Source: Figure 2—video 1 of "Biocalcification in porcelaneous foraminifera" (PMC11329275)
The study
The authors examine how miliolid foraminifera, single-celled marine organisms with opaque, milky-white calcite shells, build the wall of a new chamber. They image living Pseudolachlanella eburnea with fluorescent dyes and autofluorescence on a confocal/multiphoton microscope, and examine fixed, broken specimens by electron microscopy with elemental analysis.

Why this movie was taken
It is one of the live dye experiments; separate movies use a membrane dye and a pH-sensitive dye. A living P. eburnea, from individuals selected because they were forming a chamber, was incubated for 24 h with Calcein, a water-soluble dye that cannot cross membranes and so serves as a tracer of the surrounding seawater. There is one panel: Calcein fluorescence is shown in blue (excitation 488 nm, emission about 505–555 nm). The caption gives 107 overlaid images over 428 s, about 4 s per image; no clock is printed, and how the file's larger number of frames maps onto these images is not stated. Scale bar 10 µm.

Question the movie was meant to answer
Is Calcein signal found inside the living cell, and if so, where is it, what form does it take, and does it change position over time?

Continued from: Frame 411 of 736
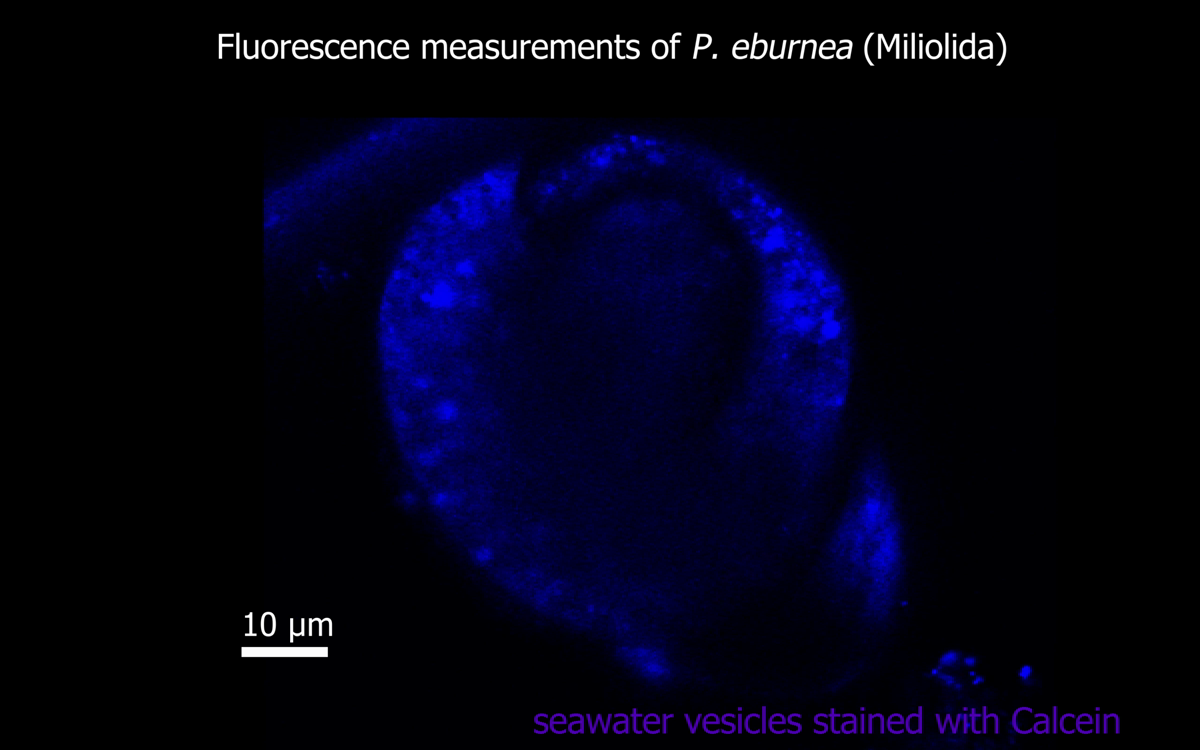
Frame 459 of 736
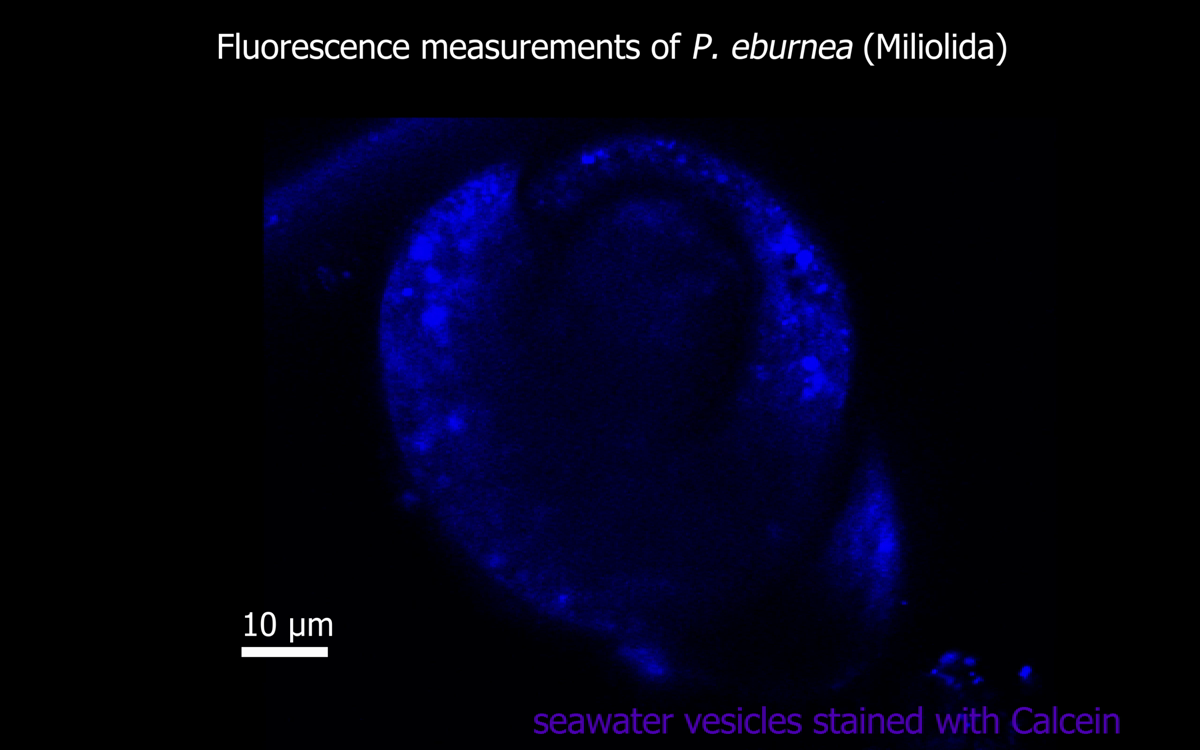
The left-flank cytoplasm now moves its cargo at very different speeds, and in both directions. The large inner body that had been advancing 5-6 µm per interval creeps less than 2 µm, and the smaller one advances about 2.5 µm. Farther on, along the chamber's lower margin, a body runs nearly 10 µm away from the upper end, about 0.35 µm/s if playback is even, so the stream has not stopped. Nearer the upper end, a 2 µm body slips back about 2.5 µm toward the tip. Such differences between neighbours fit motors that engage intermittently and in either direction. They also correct my view of the smaller inner body as simply tethered.

On the right flank, the large body from the outer edge continues another 8-9 µm toward the arch, at much the same pace as before. Other bodies gather at the flank's far end; I see no clear movement of them away from the arch. Small, rounded dye-poor spots between the vesicles are probably unlabelled organelles or vacuoles displacing Calcein-filled cargo. The arch's clumps have thinned to finer vesicles. The walls remain unlabelled, so mineral delivery is still not shown.

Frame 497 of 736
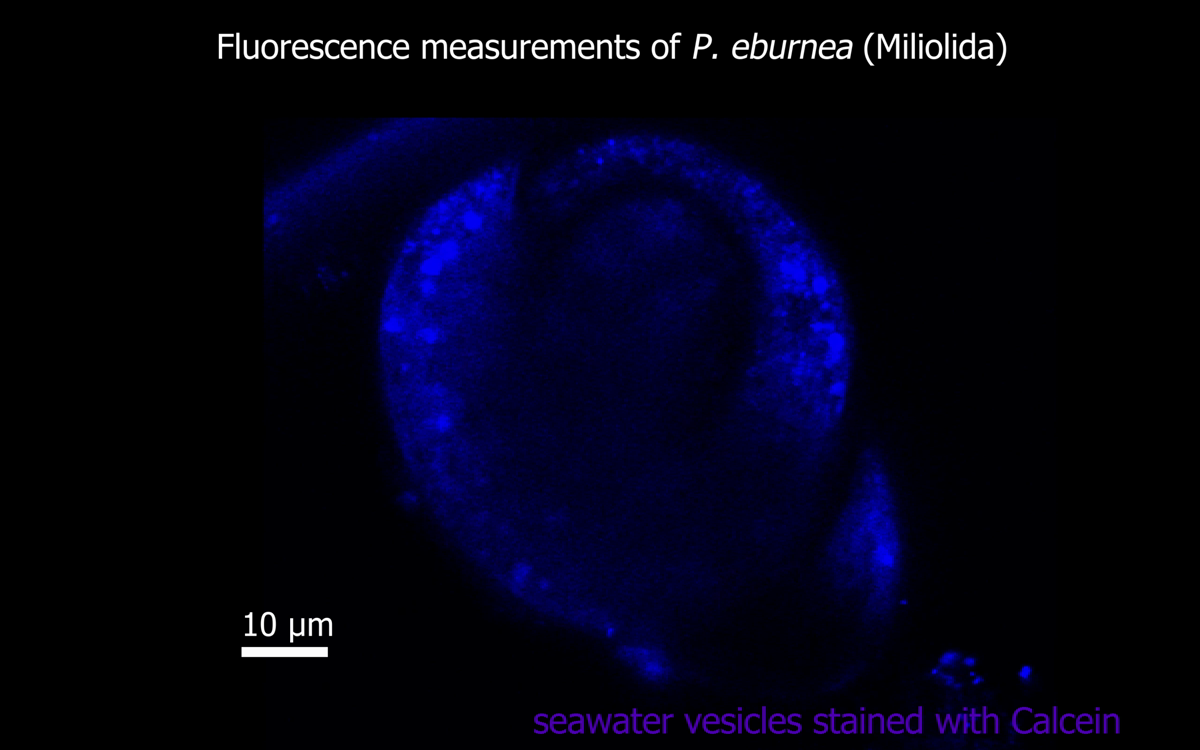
The right-flank cytoplasm is now sending more large Calcein-filled bodies toward the arch. The cluster at that flank's far end advances in successive steps of about 4 µm. A bright mass nearer the arch at the end is probably its continuation, giving a run of about 12 µm, or roughly 0.5 µm/s if playback is even. Dye-poor spots near the junction shift the same way, so unlabelled organelles probably share this stream. Other large bodies now line the outer edge behind it. In a small labelled compartment beside this flank, past a dark gap, a bright body has sharpened, perhaps by coming into focus.

On the left flank, more cargo now moves back toward the chamber's upper end: an outer-edge body by about 3 µm and probably the smaller inner one by about 6 µm, while the larger inner body barely moves. Along the lower margin, a small body travels about 6 µm the other way, away from the left flank. Such opposing runs fit bidirectional motors on microtubules better than bulk flow. The walls still gain no visible Calcein.

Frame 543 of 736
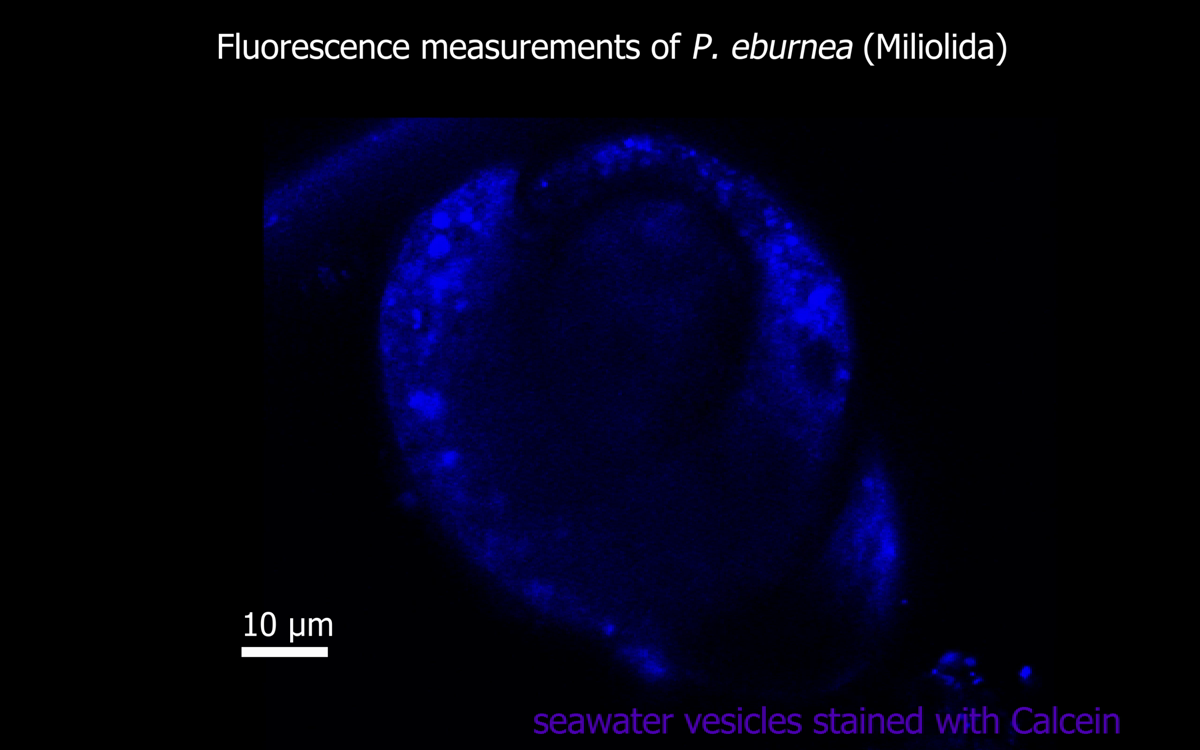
The right-flank cytoplasm is moving large dye-poor bodies among its Calcein-filled vesicles. A rounded one about 4 µm across sharpens near the junction with the arch, shifts about 4 µm toward the arch, then is lost. A similar gap then opens about 12 µm back, at the outer edge, with bright vesicles crowded on its arch side. A single image step is short for one body to make that jump backwards, so this is probably a second organelle or vacuole coming into focus. Their discrete outlines and the displacement of the first suggest unlabelled cargo sharing the traffic, though the dye cannot identify it.

On the left flank, two large bodies separate from about 4 to 7 µm: the farther one continues away from the chamber's upper end while its neighbour slips back slightly. This again fits opposing motor-driven runs better than bulk flow. New clumps sit at the arch's crown, but I cannot trace them to the right flank. Bodies on the lower margin have blurred, and the walls still gain no visible Calcein.

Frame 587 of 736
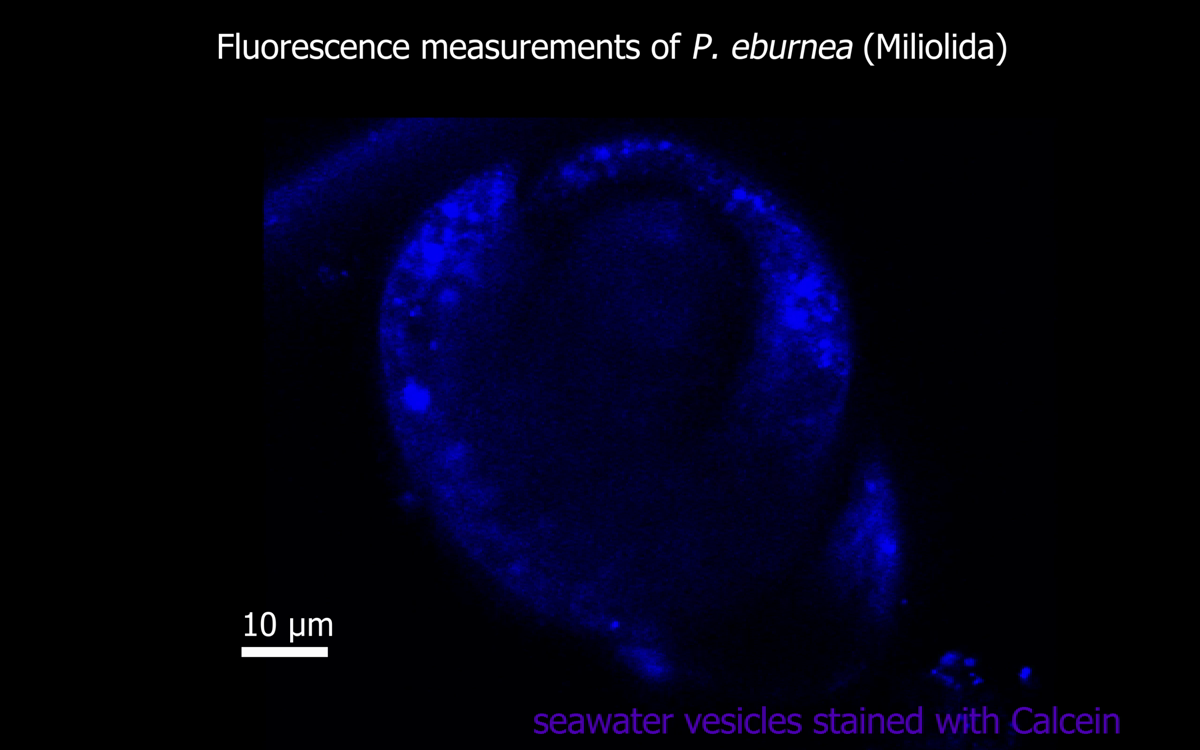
The arch's cytoplasm is now moving Calcein-filled bodies along the chamber in one direction. From the crown, a bright body shifts about 4 µm toward the arch's left-flank end before blurring, while a small body ahead creeps about 1 µm the same way and then disappears. If playback is even, the larger one makes about 0.3 µm/s, fitting motor-driven transport. A dark wall band still separates this end from the left chamber, so I see no transfer between them.

On the right flank, the large dye-poor area at the edge drifts about 3 µm away from the arch and loses contrast, while bright vesicles crowd onto its arch side. It has not been filled, which fits an unlabelled organelle slipping along the flank and partly out of focus.

On the left flank, upper bodies gather into a dense mass, and a dye-poor patch opens beyond it with a few small vesicles at its margins. The pair that was separating has nearly stalled: one body shifts about 1.5 µm outward and sharpens, probably refocusing or clustering, while the other blurs. Transport thus remains local and intermittent, and the walls show no visible Calcein gain.

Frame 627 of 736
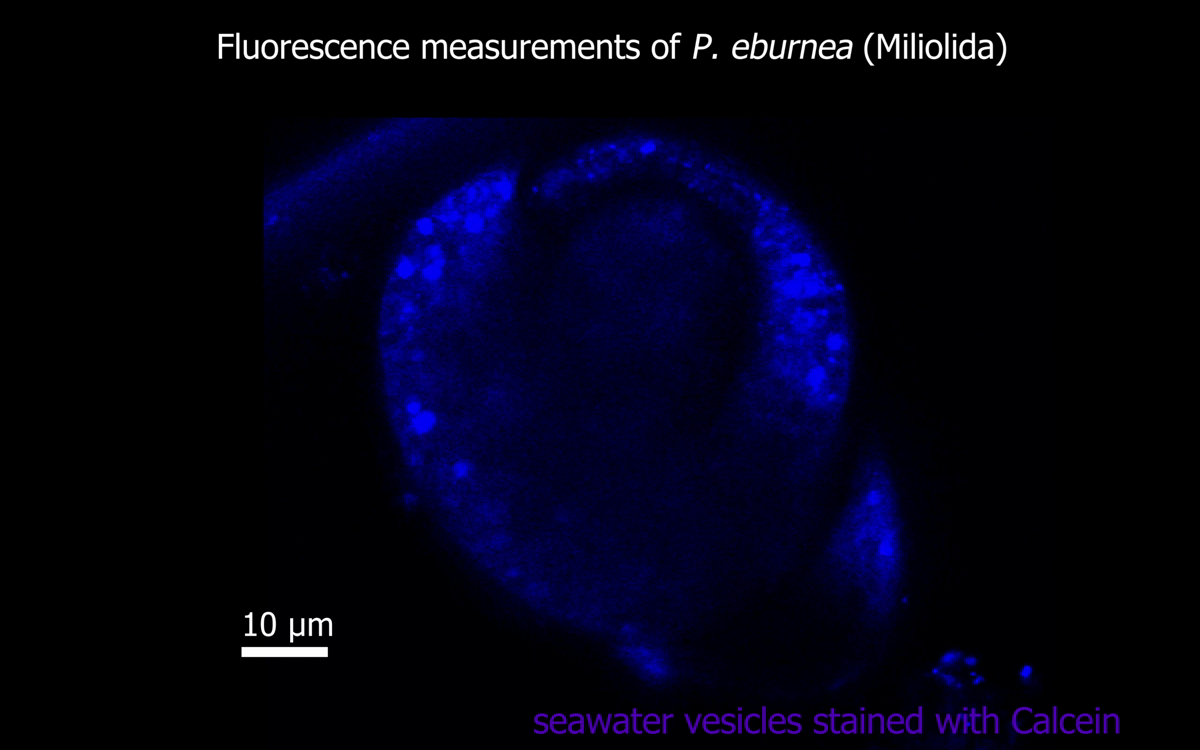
The right-flank cytoplasm now appears to carry Calcein-filled cargo away from the arch, opposite to the run toward it that I described earlier. A bright cluster enters from the arch junction and shifts down the flank in steps, about 10 µm before merging into a larger bright mass mid-flank. Lower bodies follow the same direction for roughly 4 µm, while the junction is left with finer vesicles. If playback is even, the cluster makes about 0.4 µm/s, again fitting reversible, motor-driven transport. The rounded dye-poor area at the outer edge becomes distinct again, and bright vesicles then move across it, as expected of unlabelled cargo and vesicles sharing the space.

On the left flank, the dense upper mass has loosened into separate 2 µm bodies, so it was a temporary cluster, not fusion. The stalled pair has resumed: both members move about 2-3 µm away from the upper end, and the blurred one sharpens, so it had left focus, not lost its dye. The walls still show no visible Calcein gain.

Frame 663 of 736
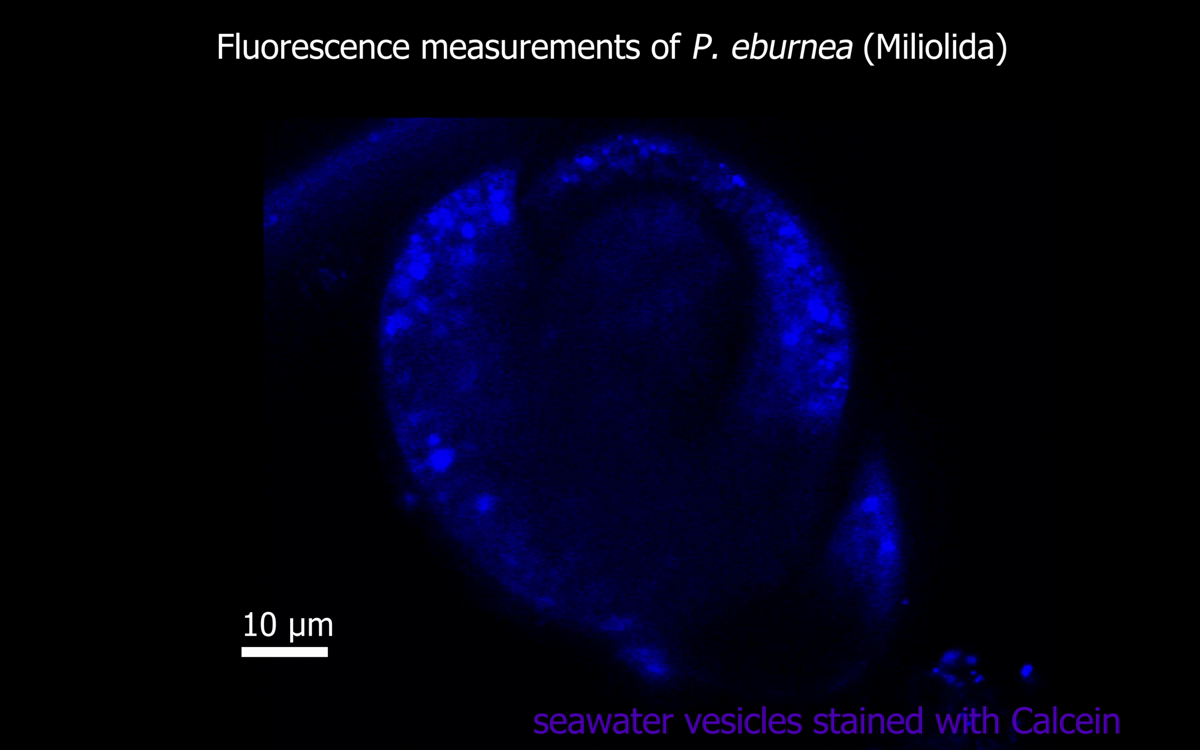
The cytoplasm of the arch is now carrying cargo in the opposite direction from its last traced run. A bright Calcein-filled body at the crown appears to travel about 11 µm toward the right flank, still visible near that junction at the end. If playback is even, this is roughly 0.5 µm/s, within reach of microtubule motors, and shows that the arch supports two-way transport, not a fixed current.

On the left flank, the large body with its small satellite and the separate body ahead both advance about 5 µm away from the chamber's upper end, half as fast as the arch body. Their spacing of about 7 µm barely changes, so they now move as if sharing a stream or track, unlike their earlier unequal runs. Behind them, vesicles gather along the outer edge, and a bright mass appears at the upper tip, perhaps refocused.

The right flank's large bodies are rearranged around small dye-poor spots, but I cannot trace them. The walls still gain no visible Calcein.

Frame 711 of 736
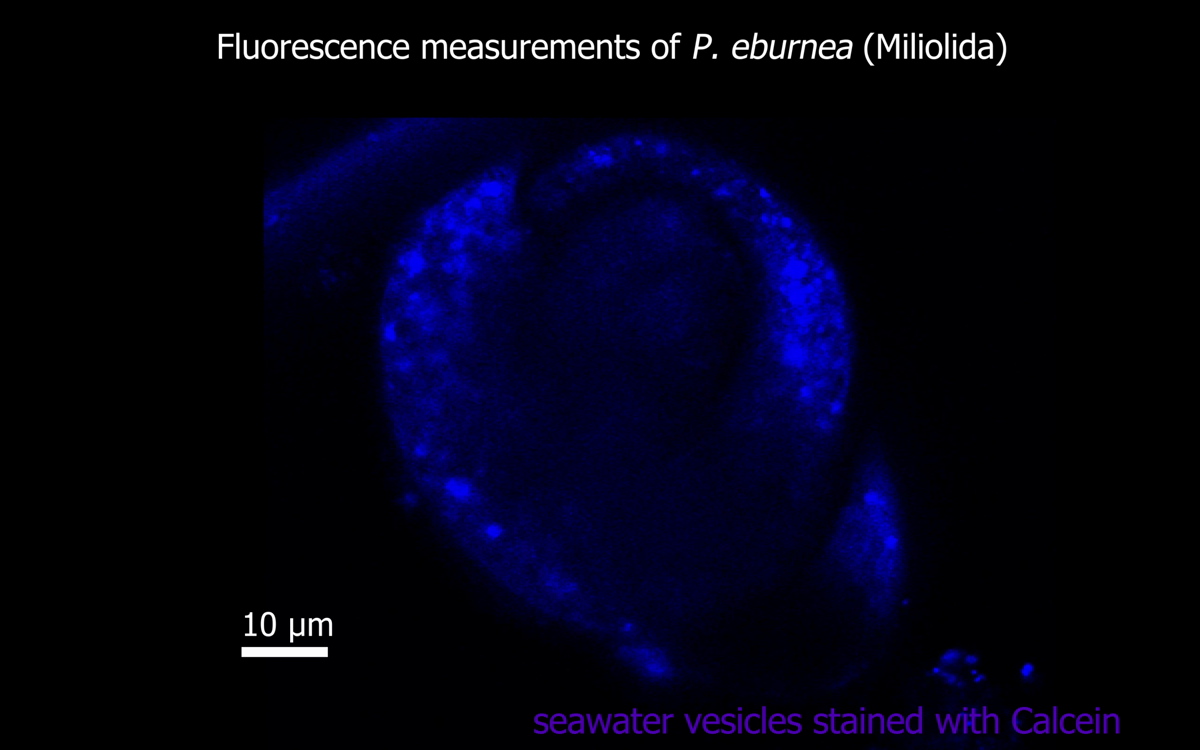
The left-flank cytoplasm is still carrying its large Calcein-filled bodies away from that chamber's upper end. The rear body advances about 4 µm and the one ahead about 3-4 µm, roughly 0.1-0.15 µm/s if playback is even, so this stream has slowed slightly. Their spacing narrows to about 5-6 µm midway, then widens a little. I said they move as if sharing a stream or track; a common route still fits, but with independently varying speeds, as expected if each cargo engages motors intermittently. Near the upper end, small dye-poor spots appear among the vesicles and then fade, probably unlabelled organelles passing through.

The body that crossed the arch appears to go on about 4 µm into the right-flank junction, at its earlier pace, before it meets a larger bright cluster and can no longer be told apart. On that flank, large bodies then gather into a bright mid-flank column. Its lower end extends about 3 µm away from the arch, while the haze beyond gives way to discrete vesicles. I see clustering, not proven fusion, and the walls still gain no visible Calcein.

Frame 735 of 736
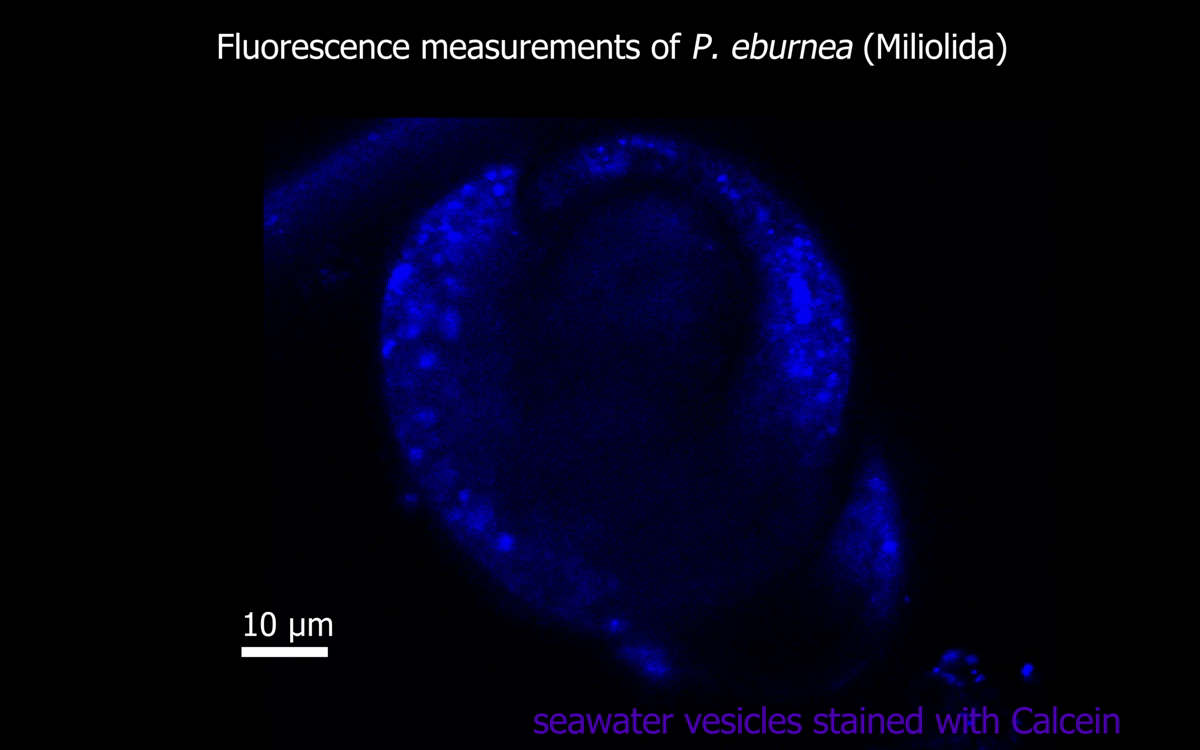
The cytoplasm is still moving its Calcein-filled cargo at uneven rates as the series ends. On the left flank, the leading large body advances about 2 µm away from that chamber's upper end. The rear body seems to follow by 3-4 µm but blurs, leaving a small, sharp body behind it, probably its earlier satellite; loss of focus explains this better than breakup. Two bodies at the outer edge slip about 2 µm the same way, while one farther down hardly moves. On the lower margin, a small body shifts about 1.5 µm the opposite way, again favouring independent motor-driven transport over bulk flow.

The right-flank column has tightened into a bright cluster about 6 µm long, with haze below it; packing and refocusing are both possible.

Overall, Calcein remains in discrete, mobile bodies consistent with engulfed seawater, with no obvious net loss. The walls gain no visible dye, so this movie shows internal transport, not delivery to the wall or where mineral forms.

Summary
*Pseudolachlanella eburnea* holds Calcein in many discrete intracellular bodies, consistent with seawater taken up by endocytosis during the 24 h incubation. It moves them through the cytoplasm inside a stationary shell. Assuming even playback (about 0.58 s per frame), large 2-3 µm bodies separate from a dense left-flank mass by about 60-75 s. Outer-edge bodies there drift away from the chamber's upper end from early on, and from about 140 to 240 s most large ones do, at about 0.2 µm/s. By about 240-290 s some reverse, while lower-margin bodies run on. Right-flank cargo runs toward the arch from about 210 to 290 s (one body about 19 µm) and away from it at about 340-365 s. An arch body crosses toward the right flank at roughly 0.5 µm/s by about 385 s. The file shows only about 63 held images against 107 in the caption, so if these are consecutive images 4 s apart, speeds are up to 1.7 times higher and times shorter. Unequal, reversible runs suggest motors on microtubules, which foraminiferal pseudopodia depend on [PMC4990898], but no cytoskeleton is labelled. Many bodies also pass through focus, so some identities are tentative. The cell's signal falls only about 6%, and the walls gain no visible dye.

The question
The movie clearly shows Calcein signal within the cell outline, in changing positions. It lies mainly in the peripheral cytoplasm of the flanks and arch, as discrete bodies of about 1-3 µm amid haze (frame 1). Frames 161, 411, 587 and 735 show different arrangements while the outline and dark wall bands stay fixed, which excludes specimen drift. The tracked left-flank (291-543) and right-flank (363-459) bodies show real displacement, not only focus changes. The identification as seawater vesicles is only partly answered: membranes, uptake and vesicle chemistry are not shown, and autofluorescence or calcium-bound dye could contribute. A spindle-shaped body outside the shell (161-221), probably an alga, also glows in this channel. Delivery to the wall and the site of mineral formation are not answered.

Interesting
First, rounded dye-poor bodies, up to about 4-5 µm, appear among the vesicles, and some shift 7-8 µm toward the arch (75-137, 497-521). They could be vacuoles, food, lipid droplets or other organelles sharing the transport route. The paper's membrane-dye movie also shows dark round bodies among its vesicles, and another shows chlorophyll-bearing bodies of about 4 µm, so ingested algae are a good candidate. I am fairly sure they are mobile, but not of their identity; imaging Calcein and chlorophyll together in fast z-stacks would test this.

Second, flow differs between chambers and reverses within them, and neighbouring bodies move unequally. This could reflect local control of motors. I am confident of the unequal movement, less so of the mechanism; 3D tracking with microtubule or actin inhibitors would separate motor transport from bulk flow.

Third, a small labelled compartment beside the right flank, past a dark gap, looks mostly diffuse at frame 1. A bright body sharpens there around frames 459-471 and then stays within about 1 µm to the end, unlike the flanks' cargo; a second comes and goes nearer the compartment's tip. Cargo may enter it, perhaps through a link to another chamber, but refocusing is equally possible and my confidence is low. Volumetric imaging and photobleaching that compartment would test for exchange.

